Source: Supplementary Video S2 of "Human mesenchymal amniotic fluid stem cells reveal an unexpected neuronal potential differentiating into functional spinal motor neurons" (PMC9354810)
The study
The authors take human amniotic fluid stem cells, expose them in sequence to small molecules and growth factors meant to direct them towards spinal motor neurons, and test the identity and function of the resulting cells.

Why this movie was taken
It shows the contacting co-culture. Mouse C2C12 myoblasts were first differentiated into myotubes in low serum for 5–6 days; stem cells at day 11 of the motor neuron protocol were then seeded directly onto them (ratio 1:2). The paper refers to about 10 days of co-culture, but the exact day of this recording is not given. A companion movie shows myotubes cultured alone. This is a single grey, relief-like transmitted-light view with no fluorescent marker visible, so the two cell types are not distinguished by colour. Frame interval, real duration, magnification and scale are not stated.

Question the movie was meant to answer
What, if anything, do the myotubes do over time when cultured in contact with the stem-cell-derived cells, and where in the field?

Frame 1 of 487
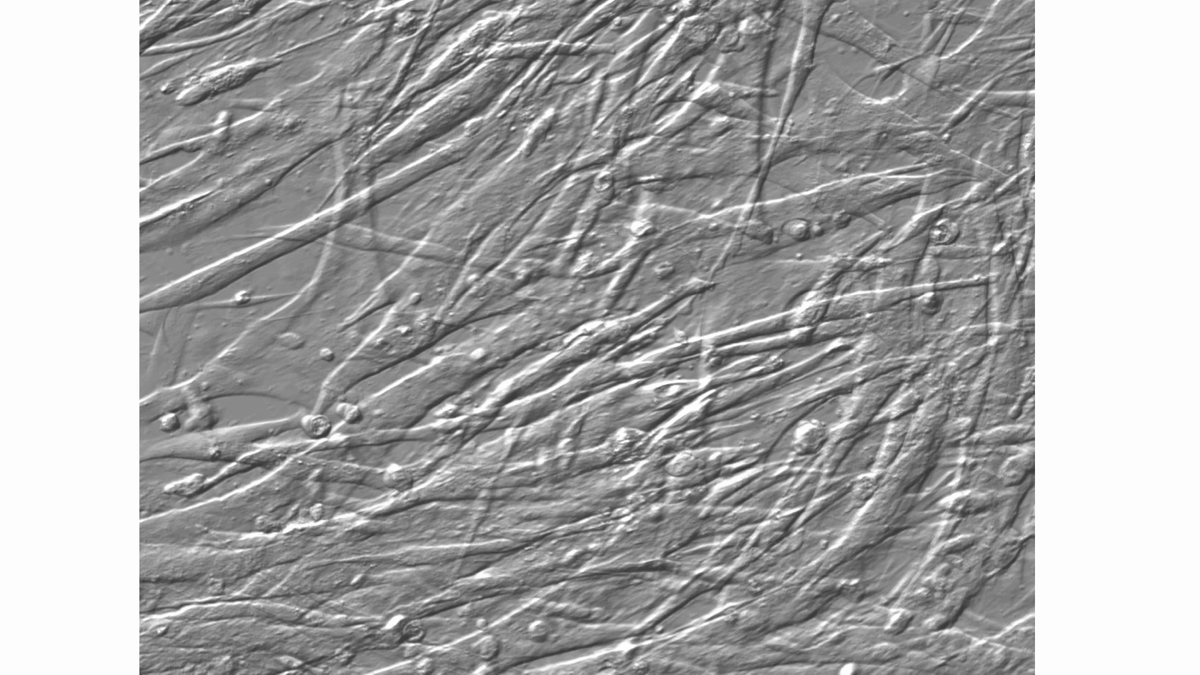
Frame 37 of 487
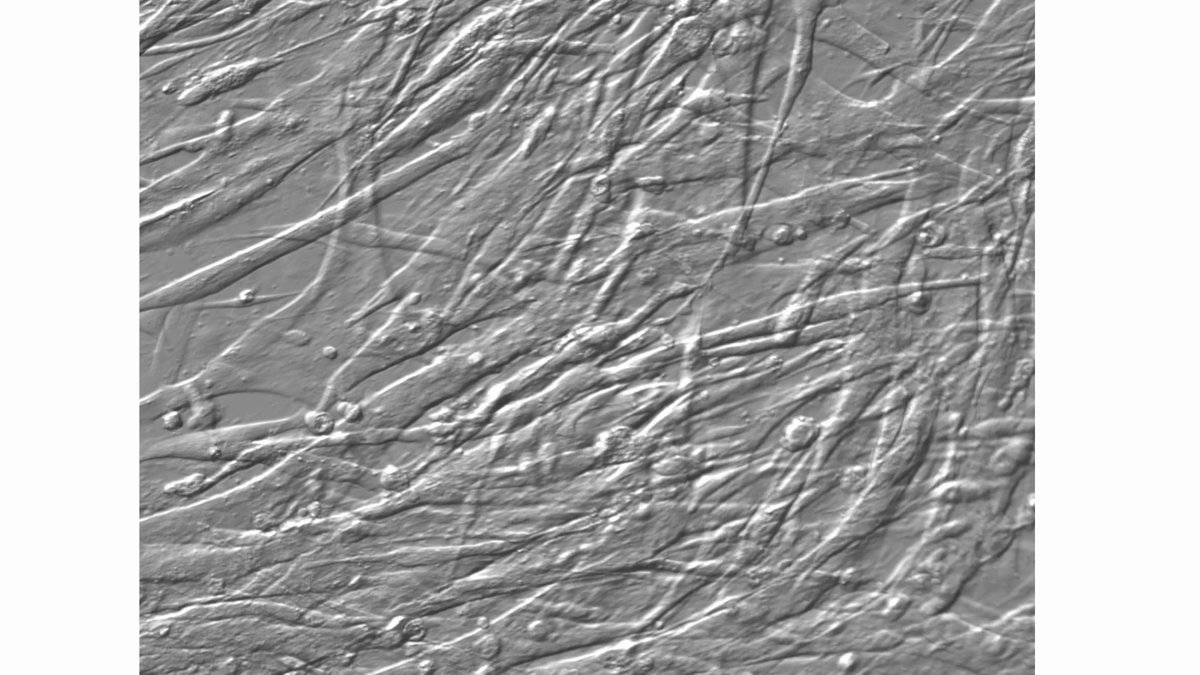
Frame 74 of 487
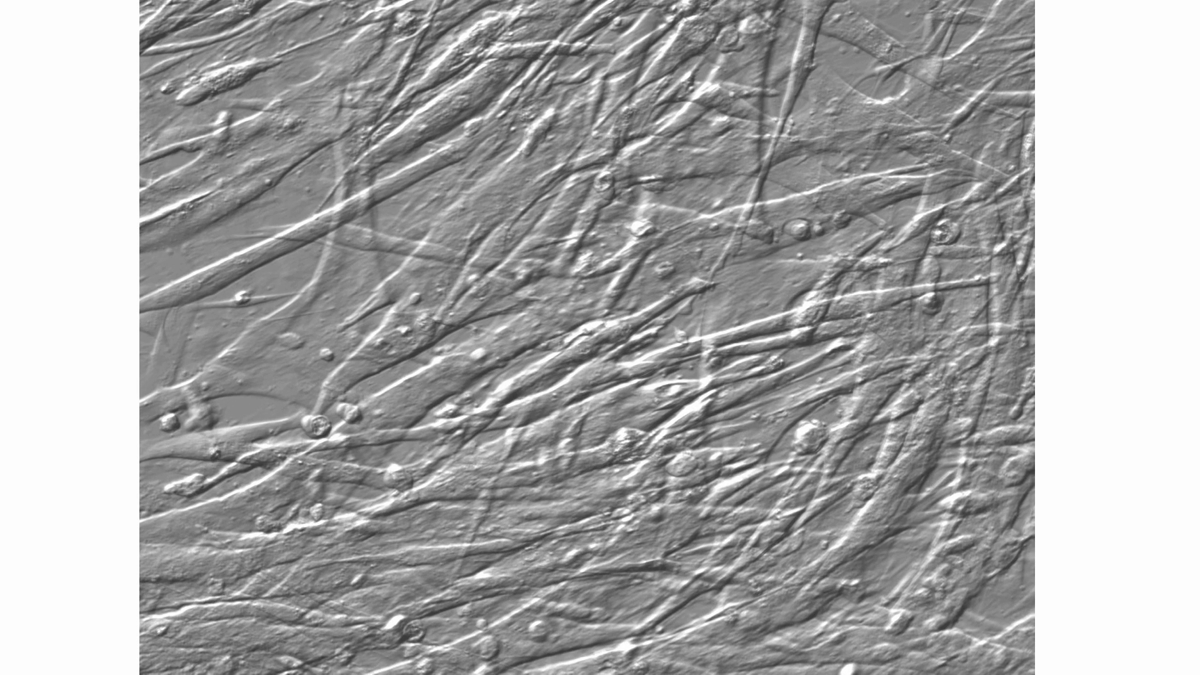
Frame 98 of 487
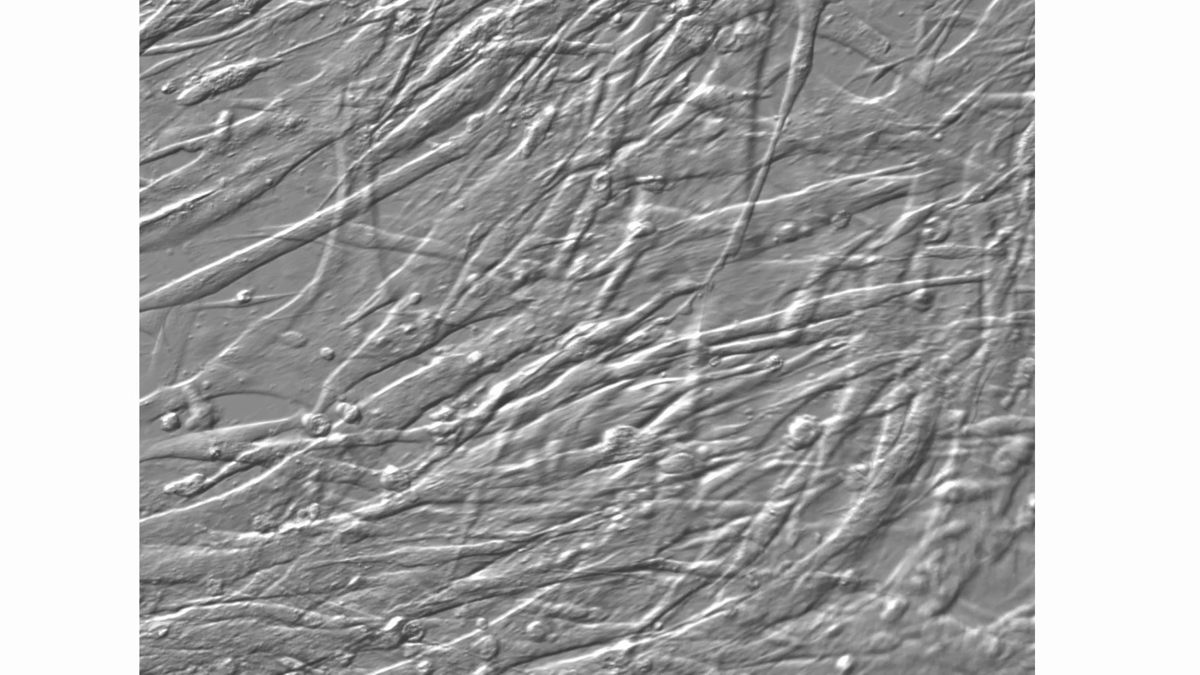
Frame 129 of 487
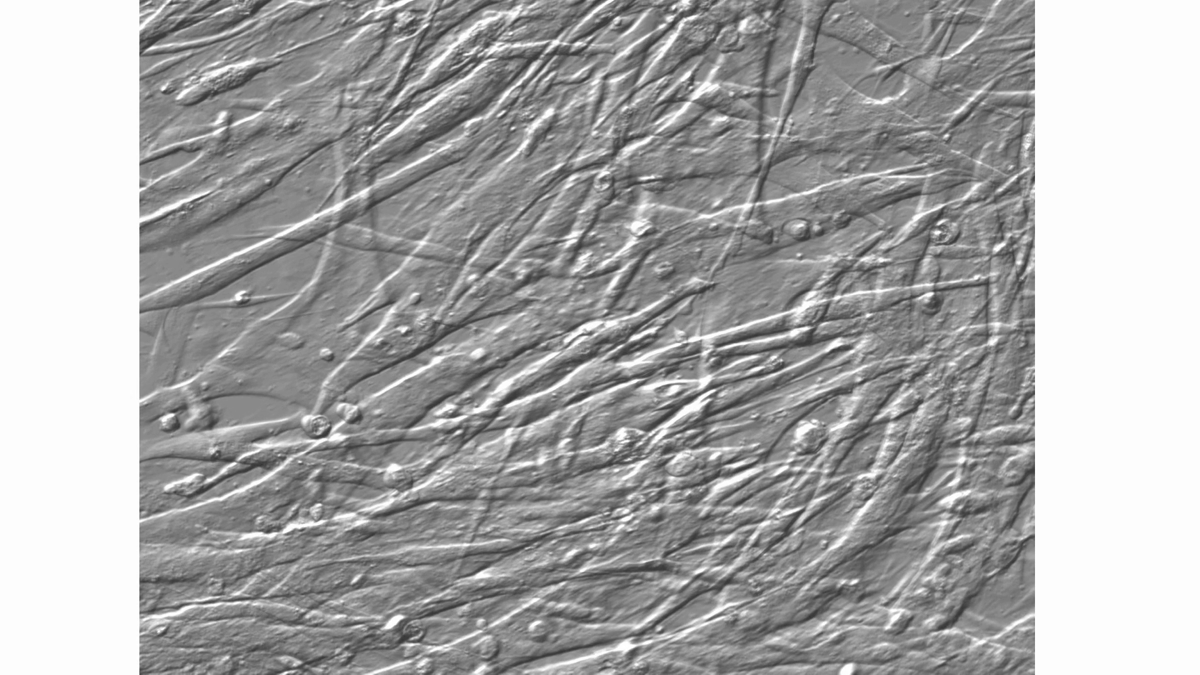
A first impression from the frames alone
The rhythm may belong to the muscle, while co-culture changes how much tissue moves together. The sheet contracts eight times, about 60 displayed frames apart. The earlier notes record that a lone myotube in the companion culture twitches about every 55 frames. If both movies share a time base, muscle with and without added cells keeps nearly the same slow rhythm. What differs is how many fibres move and how far. This suggests an intrinsic myotube pacemaker whose output is spread or strengthened in co-culture through maturation, adhesion, electrical coupling or synapses. The two cycle counts are observations. The shared time base and the interpretation are inference, and the companion is not among the frames reviewed here.

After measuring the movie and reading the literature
Muscle cells alone also beat rhythmically
In the one control movie, a single branched muscle fibre without added cells twitches about as steadily as the whole sheet does in the one mixed-culture movie (about 9 versus 10 images per beat), so steady beating alone does not show nerve control, but without a time scale or drug tests the movies cannot show that the two rhythms share a source.

What cannot be tested comes first. Saying that the rhythm belongs to the muscle, while contact changes its spread, needs real timestamps, replicate fields, and block of acetylcholine receptors and gap junctions. None is available: there is one movie per condition and no stated frame interval. The one available test, whether the periods match, gave near but not equal values.

The observation itself holds. The co-cultured sheet contracts eight times, at a mean of 59.7 displayed frames; the myotube-only movie shows nine onsets and ten ends, 53-54 frames apart. Most frames are repeats, so in distinct images the beats are about 9.9 and 8.7-8.9 apart, a difference of 11-14%. By displacement, the two sets of onset intervals do not overlap, and contractions last 2.4-2.8 images in the sheet against 3.0-3.4 in the fibre. Both results count against one common rhythm, though one field each cannot assign the difference to treatment.

Spread differs greatly. Motion exceeds 3 pixels in 77% of the co-culture field and 0.2% of the control, by a measure that recovered known shifts. All 75 rhythmic control tiles form one cluster along a branched fibre, so this is local contraction and not stage or focus movement. In the sheet, 432 of 567 tiles share one period, with shortening patches beside stretched ones; active fibres and passive towing are probably mixed.

The paper reports stronger movement in contact co-culture, calls the control's activity absent or very weak, and takes contraction as proof of working junctions. Figure 4C plots irregular distance spikes and no period. No receptor block or neuronal stimulation of the co-culture was found. The control fibre shows that regular beating alone is not evidence of innervation. The reported stillness of the non-contacting culture still supports the authors and cannot be checked, as no such movie is supplied.

Biologically this is a known kind of behaviour. Nerve-free mouse myotubes beat and synchronise (PMC6190753), and C2C12 cells can contract spontaneously (PMC6555731). The nearest comparison found no significant difference in frequency or amplitude with or without motor neurons, yet curare slowed only co-cultures (PMC4605379). Equal rhythm would therefore not settle the cause. Other co-cultures stop under bungarotoxin (PMC7599749).

My judgement: intrinsic beating of the one control fibre is likely (0.85); intrinsic pacing of the one co-culture is open (0.45); unchanged rhythm with enlarged spread is weakly supported (0.12).

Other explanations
The rivals overlap, so their probabilities do not sum to one.

1. Motor-neuron-driven rhythm through neuromuscular junctions (the paper's view), about 0.3. For: neurites ending on bungarotoxin-labelled receptors (Figure 4B); reported need for contact; nerve-muscle co-cultures contracting as one network at about 1.2 Hz and stopped by alpha-bungarotoxin (PMC7599749). Against: no blocker or neuronal stimulation here; a control fibre is rhythmic too. Untested.

2. The similar periods are coincidence or a product of export timing, about 0.5. For: one field each, unknown frame interval, periods 11-14% apart; the common 6-frame hold may come from export. Against: both files update at the same cadence, which would fit a shared acquisition rate. Untested.

3. Age, medium or maturation differences instead of synapses produce the wider spread, about 0.4 as a contributor. For: nerve-free myotubes synchronise with age (PMC6190753); control age and medium are not stated for the video. Against: the reported non-contacting culture shared media and was still. Untested.

4. A few strong fibres drag a passive sheet, about 0.4 as a contributor. For: areas of stretch beside shortening, nearly common timing. Against: shortening is scattered over 44% of the field, so several fibres probably shorten actively.

5. Looped footage, focus or stage motion, below 0.05. Matched images from successive beats differ (lag-10 differences about 2-5 grey levels against 0.44 within an image) and sampling phase drifts; beat amplitude changes by about 5%.

6. Undeclared electrical pacing, about 0.05. For: narrow interval scatter in the main movie. Against: one short interval, another period in the control, and only one responding fibre there. A search for 'pacing' and 'electrode' in the paper returned no such passage.

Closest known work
Nearest: PMC4605379 (opened). Engineered muscle with or without motor neurons had no significant difference in spontaneous twitch frequency or amplitude (n = 3 constructs each); d-tubocurarine lowered frequency only in co-culture. Same: nerve-free rhythm compared with co-culture. Differs: 3D fibrin constructs, amplitude not clearly different. It warns that similar baseline frequency does not exclude a neural contribution.

PMC6190753 (opened): primary mouse myotubes without nerves contract and become synchronised across the chip in all nine cultures. Differs: electrical recording, average about 5 Hz, no neurons.

PMC7599749 (opened): human myotubes with rat spinal explants contract as a unified network at about 1.2 Hz; nerve-free ones are still; alpha-bungarotoxin stops contraction. Supports the rival.

PMC6555731 (opened): states that C2C12 myotubes can contract spontaneously after prolonged differentiation and supplies a video.

PMC5095645 (opened): rat myotubes contract spontaneously, with simultaneous bursts in most cultures.

PMC1474771 (tried, not available).

Left as new: only that this paper's own control contains one regularly beating fibre, with a period within 11-14% of the co-culture in displayed images.

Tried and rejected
Looped footage (matched beats differ, phase drifts). Whole-field focus or stage motion (one connected cluster in the control; curved converging flow in the main field). Independent local rhythms: none found in the main movie; two weak control tiles at the edge of the picture showed long periods unrelated to contraction. Intensity-based contraction width (replaced by displacement). Amplitude CV of 0.4% (first beats only; 2.6% over all eight). Real time from the files (only PNGs) or Figure 4C (suggestive only). The first full-resolution flow run gave no numbers and was repeated at half resolution.

